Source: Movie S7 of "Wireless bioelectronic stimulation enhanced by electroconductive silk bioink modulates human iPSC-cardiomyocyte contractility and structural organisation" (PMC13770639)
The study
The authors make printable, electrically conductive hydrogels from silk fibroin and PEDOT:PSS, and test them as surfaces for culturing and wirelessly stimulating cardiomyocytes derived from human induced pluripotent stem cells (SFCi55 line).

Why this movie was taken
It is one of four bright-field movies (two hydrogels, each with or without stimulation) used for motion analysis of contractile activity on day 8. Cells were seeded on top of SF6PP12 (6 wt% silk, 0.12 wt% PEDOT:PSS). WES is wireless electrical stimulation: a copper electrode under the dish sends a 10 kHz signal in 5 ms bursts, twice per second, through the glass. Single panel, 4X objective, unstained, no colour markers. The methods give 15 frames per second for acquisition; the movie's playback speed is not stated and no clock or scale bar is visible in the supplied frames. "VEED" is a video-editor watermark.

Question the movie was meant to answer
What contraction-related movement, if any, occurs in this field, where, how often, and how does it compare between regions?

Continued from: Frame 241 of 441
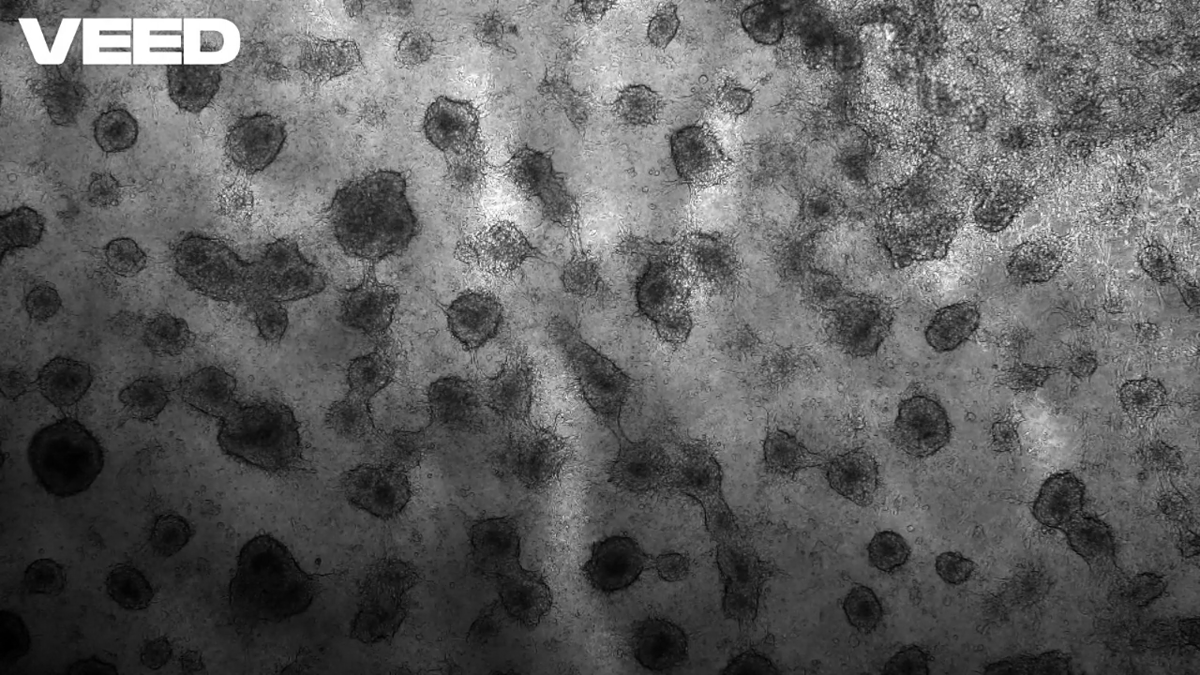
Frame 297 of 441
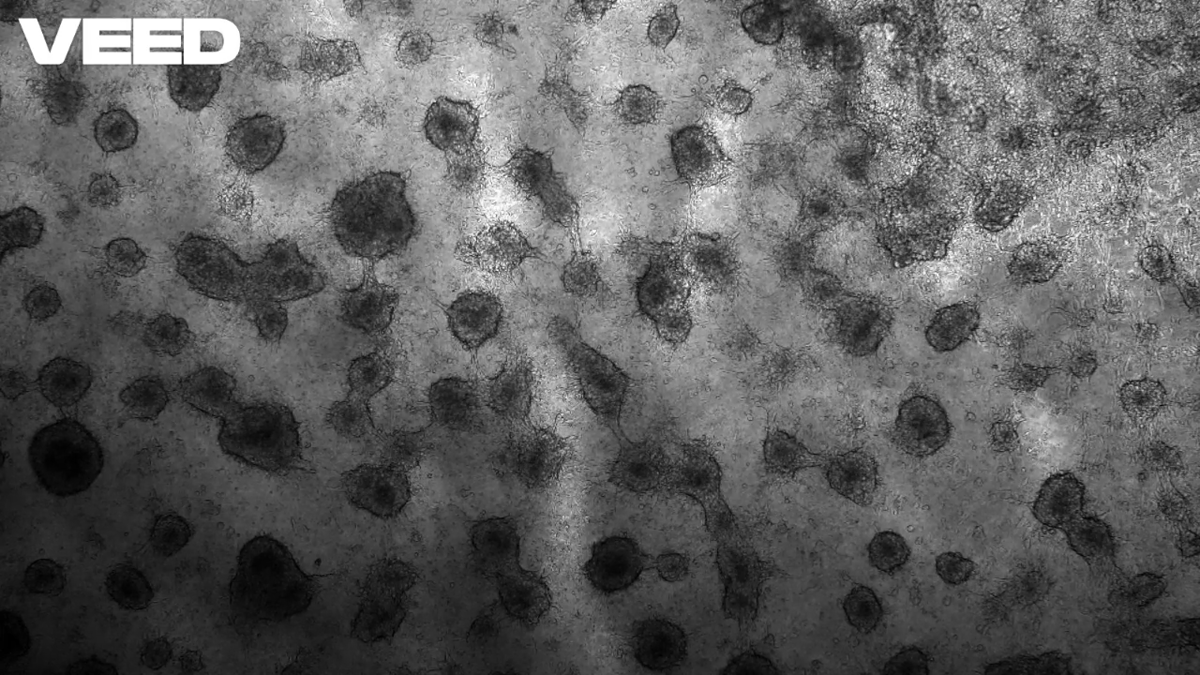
The clusters make a third shared beat, starting around frame 280, and at this moment they are just past peak shortening. The round aggregate, the lobed masses and the pear-shaped aggregate all contract again, and the rough-layer side leads once more. The beat comes about 96 frames after the second, so the rhythm is steady at one beat every 1.5 s, about 40 per minute if camera images were taken at 15 per second. A field-wide flicker at frame 251 is a video refresh, not a beat.

The clusters nearest the rough layer reach half-shortening one or two images, roughly 0.1 s, before those on the far side. That order fits excitation spreading from one side through cells or processes too fine to see. In other work, fibroblasts bridging two heart-cell networks let them beat together, with slower conduction [PMC3123623], and heart spheroids that did not touch synchronised through a shared movable surface [PMC8313529]. Either could apply here.

The dark cluster beside the rough layer sits out this beat, so the coupling does not reach every cluster.

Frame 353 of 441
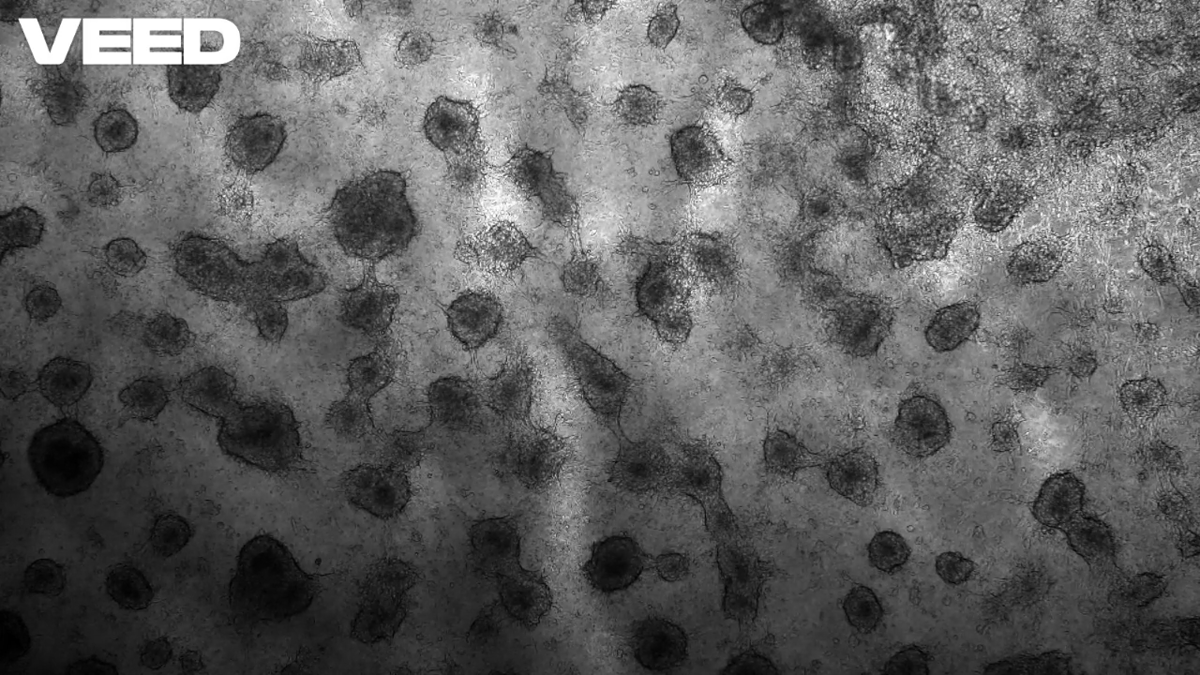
The clusters relax from their third shared beat, reaching half by about frame 308 and rest by about frame 325, and then pause. The loose, pale aggregate and the dense round ones return together, so compactness does not decide who takes part.

During that pause, the dark cluster beside the rough layer beats alone. Its free rim draws inward from about frame 335, peaks near frame 343 and is easing back, while neighbouring clusters stay still. About 153 frames have passed since its last beat, some 2.4 s if camera images were taken at 15 per second, compared with 1.5 s for the main group. A slower, independent rhythm is what a cluster's own pacemaker cells would produce without effective coupling to its neighbours.

Its independence also argues against the stimulation driving every cluster at once, since a pulse that captured all of them should have held it in step with the rest.

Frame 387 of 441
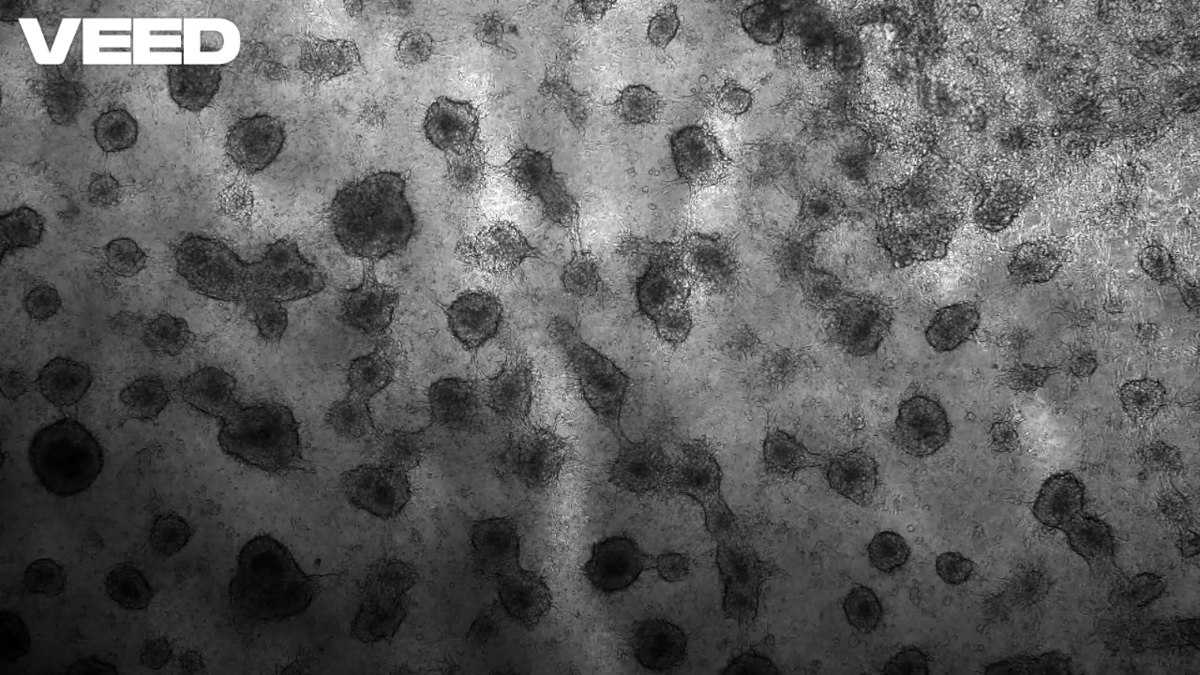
The clusters rest, then begin a fourth shared beat around frame 375 and reach full shortening now. The large tethered aggregate, the round cluster and the lobed masses contract together again, with the rough-layer side leading. The dark cluster beside the rough layer had finished relaxing from its solo beat by about frame 365 and does not contract with them.

The interval since the previous shared beat is about 97 frames, again close to 1.5 s if camera images were taken at 15 per second. Such regular spacing fits one dominant pacemaker driving a coupled group. Three stimulation intervals also last 1.5 s, so a beat on every third burst is possible in principle. The images do not mark the bursts, however, and a spontaneous rhythm at this rate would look the same. What can be excluded, if the time base holds, is a visible beat after each burst.

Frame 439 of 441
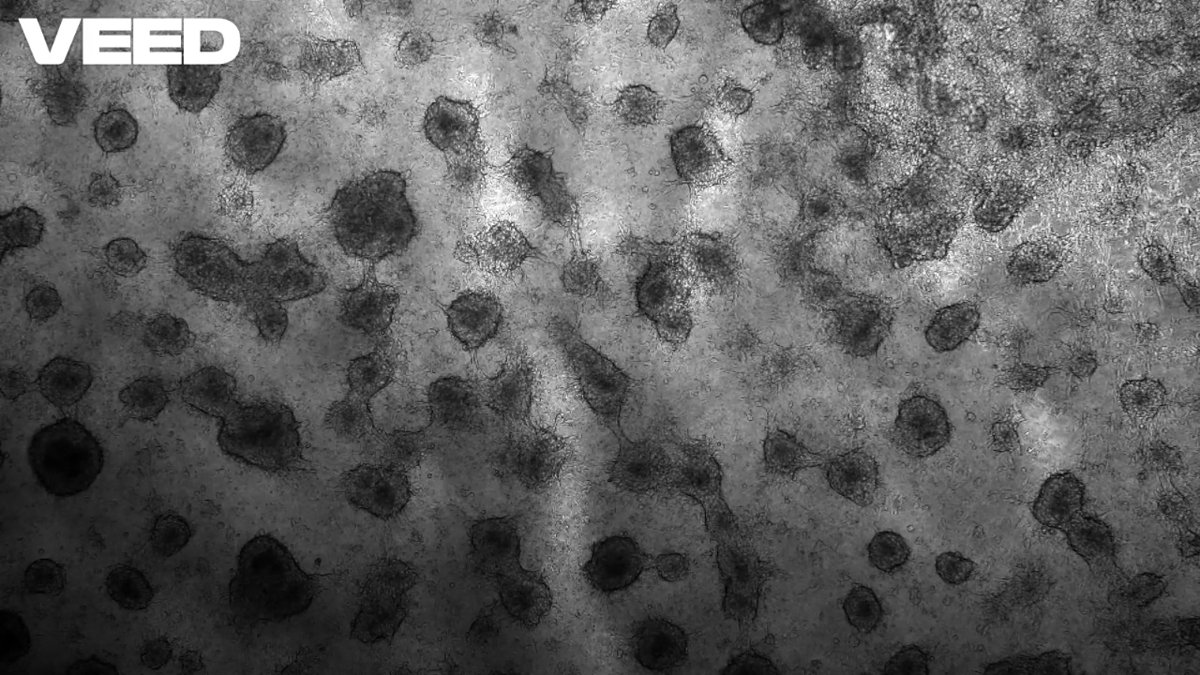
The clusters relax from the fourth shared beat, passing half-shortening near frame 404 and reaching rest by about frame 420, and the movie ends in the following pause. The main group has beaten four times, each time with much the same size and the same pattern of movement. The rate is steady, about 40 beats per minute, and the rough-layer side has led each time.

Most clusters belong to that group, whether linked by strands or apparently isolated, and the large round aggregate shows the clearest shortening. A few small or faint clusters never moved above the noise, which could mean few cardiomyocytes, weak force or poor focus. One dark cluster beside the rough layer kept a slower rhythm of its own.

If camera images were taken at 15 per second, the movie lasts about 7 s and spans about 14 bursts, so the shared beat does not follow each burst. Whether stimulation helped to synchronise the clusters cannot be judged from this field alone.

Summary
Cardiomyocytes shorten when an action potential admits calcium, which triggers further release from the sarcoplasmic reticulum and activates the sarcomeres. On day 8, most clusters on this silk/PEDOT:PSS gel do this together. They make four shared beats, with shortening greatest near frames 103, 199, 295 and 390, and relax fully in between. Of 60 clusters followed, about 50 moved in each beat. The movement is small: the large round aggregate draws its rim in by about 1.7% of its radius, stretching its forked tethers, and most others move less.

Each camera image is held for about four frames. If images were taken at 15 per second, the movie lasts about 7 s. Beats then come every 1.5 s (about 40 per minute) and stay above half-maximum for about 0.4 s, with relaxation slower than shortening. Before the first beat the field was quiet for at least 86 frames, longer than the later pauses of roughly 60.

One dark cluster bordering the rough layer follows its own slower rhythm. It beats clearly near frames 190 and 343, and probably also near frame 20.

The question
Contraction occurs across nearly the whole field, four times at regular spacing. The clusters on the rough-layer side lead, reaching half-shortening roughly 0.1 s before those on the far side. Linked and apparently isolated clusters take part alike. A few small or faint clusters show no movement above noise.

The main group does not beat after each of the twice-per-second bursts. One beat every third burst would match 1.5 s, but burst times are not marked. The companion stimulated SF6PP26 field beats about every 1.4 s, which is not a whole number of bursts, so a spontaneous rhythm is at least as likely. In the unstimulated SF6PP12 movie, many clusters beat out of step and the largest group beats about every 2 s. The stimulated field is thus faster and more synchronous, but with one field of each, differences in cluster density or coupling could explain this.

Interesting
1. Clusters with no visible link beat together. Fine processes or cells too thin to see could carry excitation: fibroblasts bridging two heart-cell networks let them beat in synchrony, with slower conduction [PMC3123623]. Alternatively, pulling on the gel could coordinate them, as heart spheroids that did not touch synchronised through a shared movable surface [PMC8313529]. I am confident of the synchrony, not of the mechanism. Cutting strands, blocking gap junctions and fast voltage imaging would separate these.

2. One cluster keeps its own rhythm beside clusters that share one. It may lack effective coupling to them. Its independence is clear from two solo or mistimed beats and three missed shared beats, though it was seen for only a few cycles. A longer recording, with connexin 43 staining of the gap around it, would test this.

3. The same side leads each beat. It could hold the fastest pacemaker cells, or excitation could enter from outside the field. The order repeats across beats, but a delay of one or two camera images is near the timing limit. Voltage or calcium imaging at a higher frame rate, with burst times recorded, would locate the origin and show whether bursts set it.

